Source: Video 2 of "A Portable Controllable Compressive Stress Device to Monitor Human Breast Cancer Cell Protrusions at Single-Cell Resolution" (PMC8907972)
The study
The authors build a device in which human breast cancer cells lie on, or are sandwiched between, thin transparent agarose gels. The weight of the upper gels compresses the cells while they are watched live, to study membrane protrusions and movement where cells adhere poorly to the substrate.

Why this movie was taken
It shows the condition without an upper gel, so without applied compression. MDA-MB-231 cells were transfected with actin-GFP (green, reports actin) using a baculovirus vector, seeded on the low-adhesive agarose surface and left to settle for 60 min before filming. Single fluorescence panel; frames 1 min apart. The printed clock runs from 01:02 to 02:00, read here as hours:minutes. Scale bar 25 µm.

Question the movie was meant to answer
What shape and protrusions does an uncompressed cell have on a low-adhesive surface, do they change over time, and does the cell change position?

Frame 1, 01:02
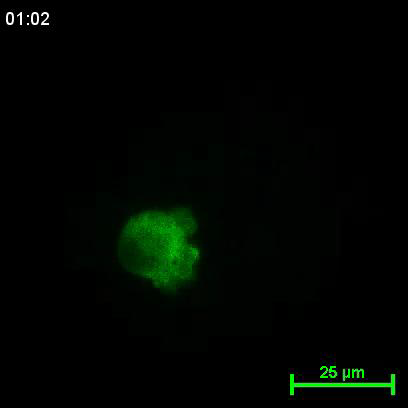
This MDA-MB-231 breast cancer cell has almost nothing to grip, so its shape is set mainly by its own actin cortex, the thin actin-myosin shell under the membrane. On adhesive surfaces these cells typically spread and elongate, because integrin anchorage lets actin polymerization push out flat lamellipodia. Agarose offers few binding sites, so cortical tension tends to keep a cell round, and protrusions form either as blebs, where pressure lifts membrane off the cortex, or as actin-driven lobes and ruffles. With no gel on top, the movie asks which protrusions arise without compression, how they change, and whether they can move the cell.

The picture stamped 01:02 is a copy of the one stamped 02:00, so it shows the cell late in the recording and is not a starting state. The cell is compact, roughly 20 µm across, and polarized: one side is smoothly curved, while the opposite side carries several blunt lobes a few micrometres long. Actin-GFP is enriched in the cell body just behind these lobes and at the tip of one, whereas the upper lobe is dimmer. Because the reporter marks monomeric as well as filamentous actin, and thickness adds signal, this is not proof of a denser network. The dim area toward the smooth side is possibly the nucleus, which largely excludes actin. A single frame cannot separate blebs from ruffles; their growth and retraction should.

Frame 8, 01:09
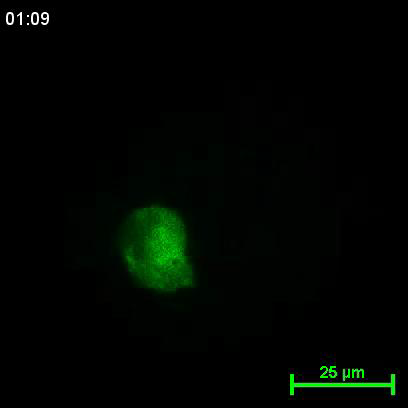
The cell is cycling its protrusions within minutes, in a way that fits blebbing better than steady lamellipodial growth. These pictures, stamped 01:03 to 01:09, follow directly on the late picture before them, so they too show late behaviour. The upper lobe is gone by 01:03, and others come and go along the same side; at 01:04 the flank is a compact, actin-bright edge, as expected if lobes have just been pulled in. The clearest case is a dim, blunt lobe at 01:07, a quarter-turn or more around the cell from the original lobed side. It is gone a minute later, leaving a rounded margin with bright actin-GFP patches, one of which was already present beside its base. In this cell line, blebs on ordinary dishes expand free of actin, typically within 30 s, then gain actin and retract within about 2 min (PMC9016622). The low-actin lobe and its speed match that, though one-minute sampling misses the expansion and a thin ruffle would also look dim.

By 01:09 one blunt lobe remains. Protrusion sites have shifted, perhaps because the weak cortical region moves or the cell rolls slightly. The body has barely moved, so these protrusions are probably finding too little grip to pull it forward.

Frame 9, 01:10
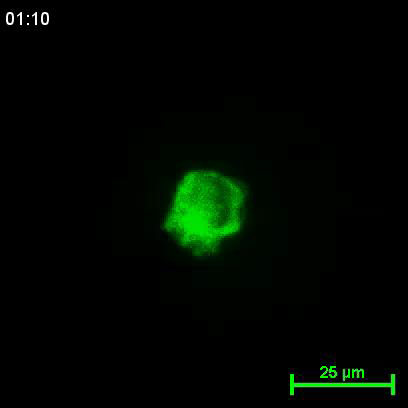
The cell begins the recording round-bodied and already pushing short, actin-containing protrusions out of one side. It has not leapt here from its 01:09 position: this is the earliest picture, and those stamped 01:02 to 01:09 belong after the end. The offset of about 15 µm, the turned orientation and actin-GFP about 1.8 times stronger in total therefore compare the start with the end of the experiment and say nothing about one minute of movement; much of the difference in brightness is probably bleaching.

The cell is about 20 µm across. Actin-GFP outlines a cortical rim around a dim, possibly nuclear region on one side, and on the other concentrates at the base of several short protrusions, one pointed and others ragged. A cortex that is closed on one side and irregular on the other means the cell is polarized even with little to hold. These actin-containing, angular lobes look less like smooth, newly inflated blebs, so ruffles or retracting blebs are plausible, and a single picture cannot settle it.

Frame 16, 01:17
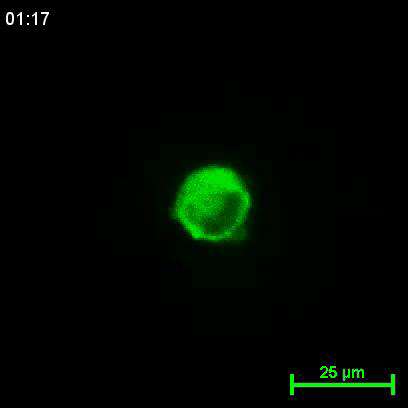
The cell throws out the largest protrusion since 01:10, then pulls it back and rounds up, as if the protrusion found no lasting grip. By 01:12 actin-GFP has gathered in a bright, blunt knob on the ragged side. The knob is already drawn in at 01:13, leaving a bright patch in the margin, and by 01:14 a dimmer, angular lobe about 9 µm long extends beside it. Most of the lobe is withdrawn within a minute, and by 01:17 only small, faint lobes remain outside a nearly continuous cortical rim.

The fast withdrawal fits actomyosin contraction, but the lobe's angular outline and actin throughout suit an unattached ruffle or sheet at least as well as a collapsing bleb. The faint lobes outside the rim at 01:16 and 01:17 look more bleb-like, so the cell may make both.

Protrusions stay mainly on one side, so polarity persists, yet the body moves only 2 to 3 µm in seven minutes. Bright actin now caps the opposite side, possibly through internal redistribution, rolling or a focus shift.

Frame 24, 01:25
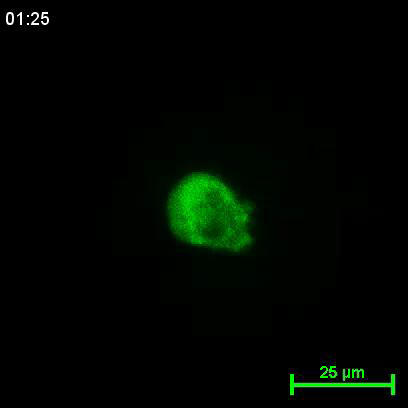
The cell switches from a nearly round, closed cortex to a front-rear shape, with blunt lobes concentrated on one flank. At 01:18 the actin-GFP rim is still nearly continuous; by 01:20 it is less distinct beside the dim, probably nuclear region, and by 01:21 several lobes bulge from that flank. A local loss of cortical strength, letting myosin-driven pressure push the surface out, would fit, although a focus change or partial roll could also hide the rim and move the bright actin to the opposite side.

The largest dim lobe, about 5 µm long, mostly withdraws between 01:21 and 01:22. Its neighbour lies beyond a bright actin band and has an actin-marked edge by 01:22, as expected if cortex reforms around a bleb. This strengthens the case for blebbing, though the ragged lobes at 01:25 could still be ruffles. The body narrows toward them without advancing its smooth rear, suggesting the cell deforms but gains little traction.

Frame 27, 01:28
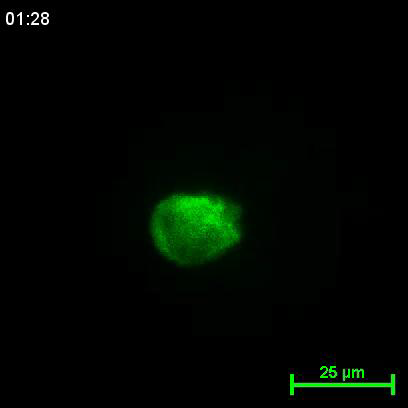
The cell keeps remodelling the same flank, and actin concentrates where protrusions have withdrawn and re-formed. The ragged lobes of 01:25 are mostly pulled in by 01:26, leaving bright actin-GFP patches along that margin and beside a small notch. By 01:27 dimmer, short lobes project beyond a bright actin band, and by 01:28 they have merged into a blunt wedge with a dim lobe beside it. Contraction of a thickened cortex, followed by renewed outflow past it, would explain this, but the angular, actin-containing outlines still allow ruffles.

The cell also shifts about 5 µm over three minutes, partly sideways and partly away from its lobes, so the lobes are evidently not pulling it forward. The dim areas now lie nearer the rear and lower side, while bright actin has moved to the upper margin. A slow roll of a loosely held cell probably fits both changes, although drift combined with internal rearrangement could look similar.

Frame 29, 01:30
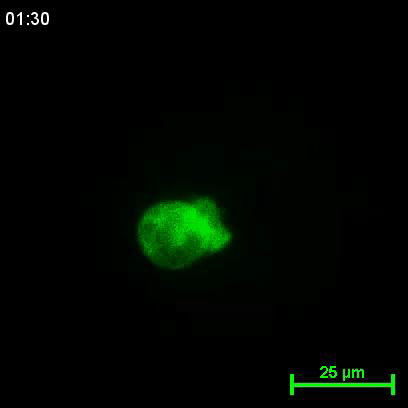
The cell concentrates its actin where the lobed flank joins the body, and the two become distinct: a rounded, dimmer body and an actin-rich protrusion. At 01:29 the previous wedge has become a broad, blunt-ended lobe with strong actin-GFP near its outer edge and a dim fringe beyond. By 01:30 the brightest actin forms an oblique band across its base, leaving one pointed, actin-rich tip and a dimmer rounded lobe. Cortical contraction could gather actin this way, perhaps narrowing the neck, though folding or thickness could also brighten it. The dim lobe still allows blebbing; the actin-filled wedge fits a ruffle or a bleb that has rebuilt its cortex.

The whole cell shifts another 3 µm or so away from its lobes, the smooth side moving first and the lobed side following. Calling that smooth side the "rear" therefore assumed too much: the lobes may be trailing like a contractile tail. With no fixed landmark, passive sliding or drift remains at least as likely.

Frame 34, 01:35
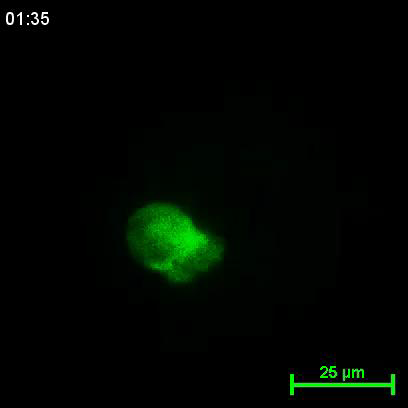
The cell constricts into a rounded body joined to a blunt protrusion, supporting the earlier suggestion of a narrowing neck. A waist appears at 01:31 and deepens to roughly 10 µm across by 01:33, a little under two-thirds of the 16 µm body width. A contractile actomyosin band could pinch it this way, but myosin is unlabelled and the waist may simply mark the base of a large protrusion.

Beyond the waist, the broad, fairly dim lobe of 01:33 becomes narrower and actin-rich by 01:34, as expected if cortex thickens and contracts, although folding would also brighten it. By 01:35 bright actin is concentrated at the neck, with a shorter, dim lobe beyond. A second dim lobe, just detectable at 01:34, grows past an actin streak on the neighbouring flank; this is the more bleb-like event, perhaps driven by pressure redirected from the contracting lobe.

The smooth side creeps about 2 µm away from the lobes, mostly before 01:33 while the neck is deepening, and then hardly moves although the lobes keep remodelling. Most protrusive activity here yields little sustained movement.

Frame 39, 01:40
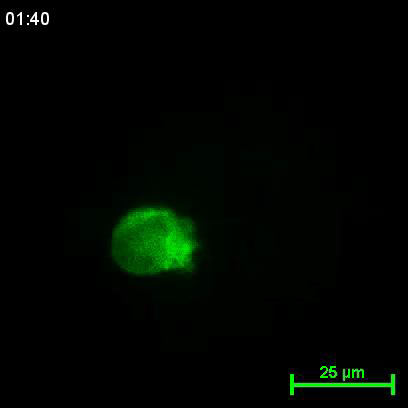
The cell keeps rebuilding and withdrawing the protrusions on one flank while its smooth, rounded side moves away from them. By 01:37 the deep waist is largely lost as a broad, actin-filled lobe swells beside the body, so the neck is evidently not a stable contractile ring. A minute later that lobe has given way to a blunt, actin-rich finger and a separate dim lobe. At 01:39 actin-GFP is concentrated in a knob with dimmer lobes on either side, and by 01:40 the knob has shortened into a ragged cap. Dim lobes beside actin-rich ones fit blebs at different stages of cortex rebuilding, though ruffles could coexist.

The smooth side moves about 4 µm in five minutes, again away from the lobes, while the lobed side draws in about 6 µm, mostly in the last minute. This repeated direction strengthens the idea that the lobes form a contractile, uropod-like tail. Self-propulsion remains unproven, because passive drift plus tail retraction would look much the same.

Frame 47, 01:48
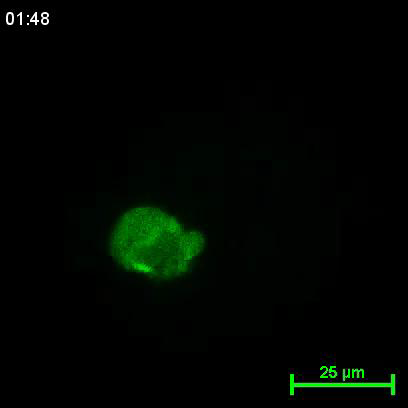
The cell draws its ragged cap in, rounds up, then shifts its protrusions around its edge. By 01:43 the actin-GFP that filled the cap forms a bright crescent along the lobed flank, as expected if a retracted protrusion's cortex is compacted by contraction. Dim lobes beyond this crescent move clockwise from the flank at 01:44 to the underside by 01:47, while a faint bump appears briefly on top at 01:44. Membrane peeling from the cortex ahead and regaining cortex behind, as in the "circus" blebbing of other rounded cells, could produce this, but separate blebs or a partial roll remain possible.

By 01:47 the crescent has broken up, leaving a bright lower patch, though a focus change may contribute. At 01:48 a smooth, round lobe about 5 µm long bulges from the original flank, the most bleb-like shape yet.

The body stays almost in place, so a lasting, uropod-like tail driving movement, suggested earlier, now looks less likely.

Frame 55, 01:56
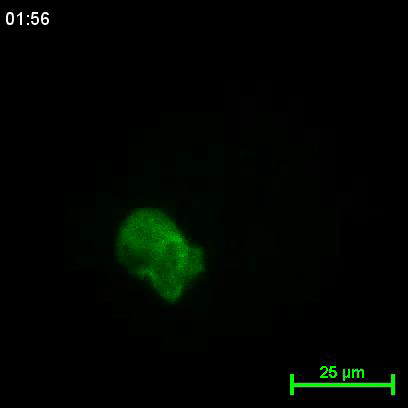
The cell moves from fast, bleb-like cycling to a slower, more sustained outgrowth. By 01:49 the round lobe is gone, a bright actin-GFP band lines the margin where it stood, and a dim lobe about 5 µm long has appeared on the underside. That is the clearest bleb sequence so far: new cortex probably contracted one bleb as another opened elsewhere. The underside lobe is largely withdrawn by 01:51, while actin gathers in a flank knob.

From 01:52 the flank broadens into a single actin-containing protrusion, which divides into two lobes by 01:55. The lower one lengthens about 4 µm between 01:53 and 01:56, slow for one bleb; actin polymerization or repeated small blebs with cytoplasmic flow could drive it. Bright patches fade, perhaps through dispersal, bleaching or focus.

The smooth side shifts less than 2 µm, so even this longer-lived protrusion gives little movement. Two separate dim areas at 01:55 make the earlier nuclear assignment, and rolling inferred from it, less secure.

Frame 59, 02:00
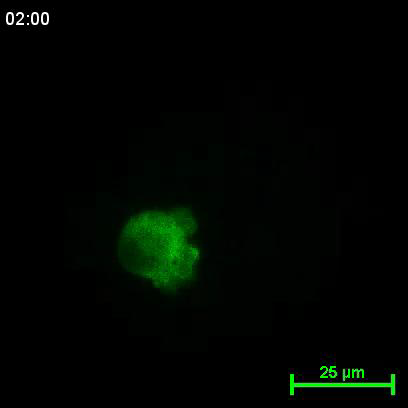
The cell abandons its slower outgrowth and returns to minute-scale cycling, so the change noted at 01:56 was a temporary phase, not a lasting switch. By 01:57 the lower lobe has shortened and narrowed, leaving a bright actin-GFP spot near its tip. By 01:58 actin also gathers in a flank knob as the dim lobes there shrink, while a new dim lobe extends about 4 µm past the bright spot. Cortical contraction in one place and pressure-driven outflow in another would explain this pairing. The bright patches disperse by 01:59, and by 02:00 a rounded, dim, bleb-like lobe stands on the upper flank beside an angular, actin-edged one that could be a ruffle or a bleb rebuilding its cortex.

The smooth side shifts by only about 1 µm. Fifty minutes after the 01:10 picture that opens the recording, the uncompressed cell still makes short-lived, mostly one-sided protrusions without spreading, probably because the agarose gives little grip. The pictures stamped 01:03 to 01:09 continue from here, so the upper lobe just described is withdrawn within the next minute.

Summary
The cell balances actomyosin tension against internal pressure. With little adhesion, protrusions swell from probably weak cortical sites, gather actin and retract, as in blebbing elsewhere; myosin and pressure were not imaged. The pictures are out of order in the file: the recording starts at 01:10, runs to 02:00, and continues with those stamped 01:03 to 01:09, while 01:02 is a copy of 02:00. Position, falling actin-GFP brightness and the image background all join up in that order. The 15 µm jump at 01:10 is therefore a splice, not movement.

The cell withdrew a roughly 9 µm lobe after 01:14 and was nearly round, with a closed actin rim, at 01:17. Lobes then formed mainly on one flank, with an actin band at their base at 01:30, a waist by 01:33 and a ragged cap at 01:40. It rounded by 01:43, made round lobes around 01:48–01:49, sustained one outgrowth until 01:56, then resumed minute-scale cycling, which lasted through the final pictures (stamped 01:03–01:09). The cell's centre moved about 17 µm between 01:17 and 01:40, about 0.7 µm per minute, followed by only about 2 µm of net movement.

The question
Largely answered for this cell. The uncompressed cell is rounded, with a body about 15–20 µm across and mostly one-sided, blunt or ragged lobes a few micrometres long. Shape and protrusions clearly change: compare the rounded cell at 01:17 with the actin-rich wedge at 01:30, the ragged cap at 01:40 and the several lobes at 02:00. Some lobes match the blebs of this cell line, which typically expand within 30 s and retract within about 2 min (PMC9016622), but one-minute sampling cannot exclude ruffles.

The cell does change position, by almost one cell diameter between 01:17 and 01:40. This movie has no fixed landmark, so drift, rolling and migration cannot be separated within it. In the companion Movie S3, four beads on the same kind of surface shift by only about 2 µm in two hours, while the most mobile lone cell ends about 32 µm from its start. Active movement is therefore plausible here, but that was a different recording. The compressed cell of Movie S1 is elongated, with actin-rich edges at both ends, unlike this one; one cell each cannot establish compression's effect.

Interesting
The body shifts mainly away from its lobes between 01:17 and 01:40, then nearly stops although protrusions continue, and from 01:50 its smooth side even slips 2 to 3 µm back toward them. A contractile, uropod-like tail could do the first part, but so could rolling or local drift. My confidence in this mechanism is low. Beads or neighbouring cells in the same field, and myosin inhibition with blebbistatin, would test it.

Protrusions keep returning to one flank after retraction, even after the cell rounds at 01:43. The cell may retain a weakly attached cortical domain there. I am fairly confident of the recurrence from 01:20, but not of its cause. Imaging ezrin, which links membrane to cortex, together with myosin in 3D would separate this from cell orientation.

Actin-GFP often brightens at a lobe's base or edge as it retracts, as at 01:49, suggesting cortex rebuilding. Confidence is moderate, because folding, thickness and focus also alter brightness. Imaging every 1–2 seconds with membrane and F-actin markers would distinguish blebs from ruffles; Arp2/3 inhibition should reduce ruffles more directly than blebs.

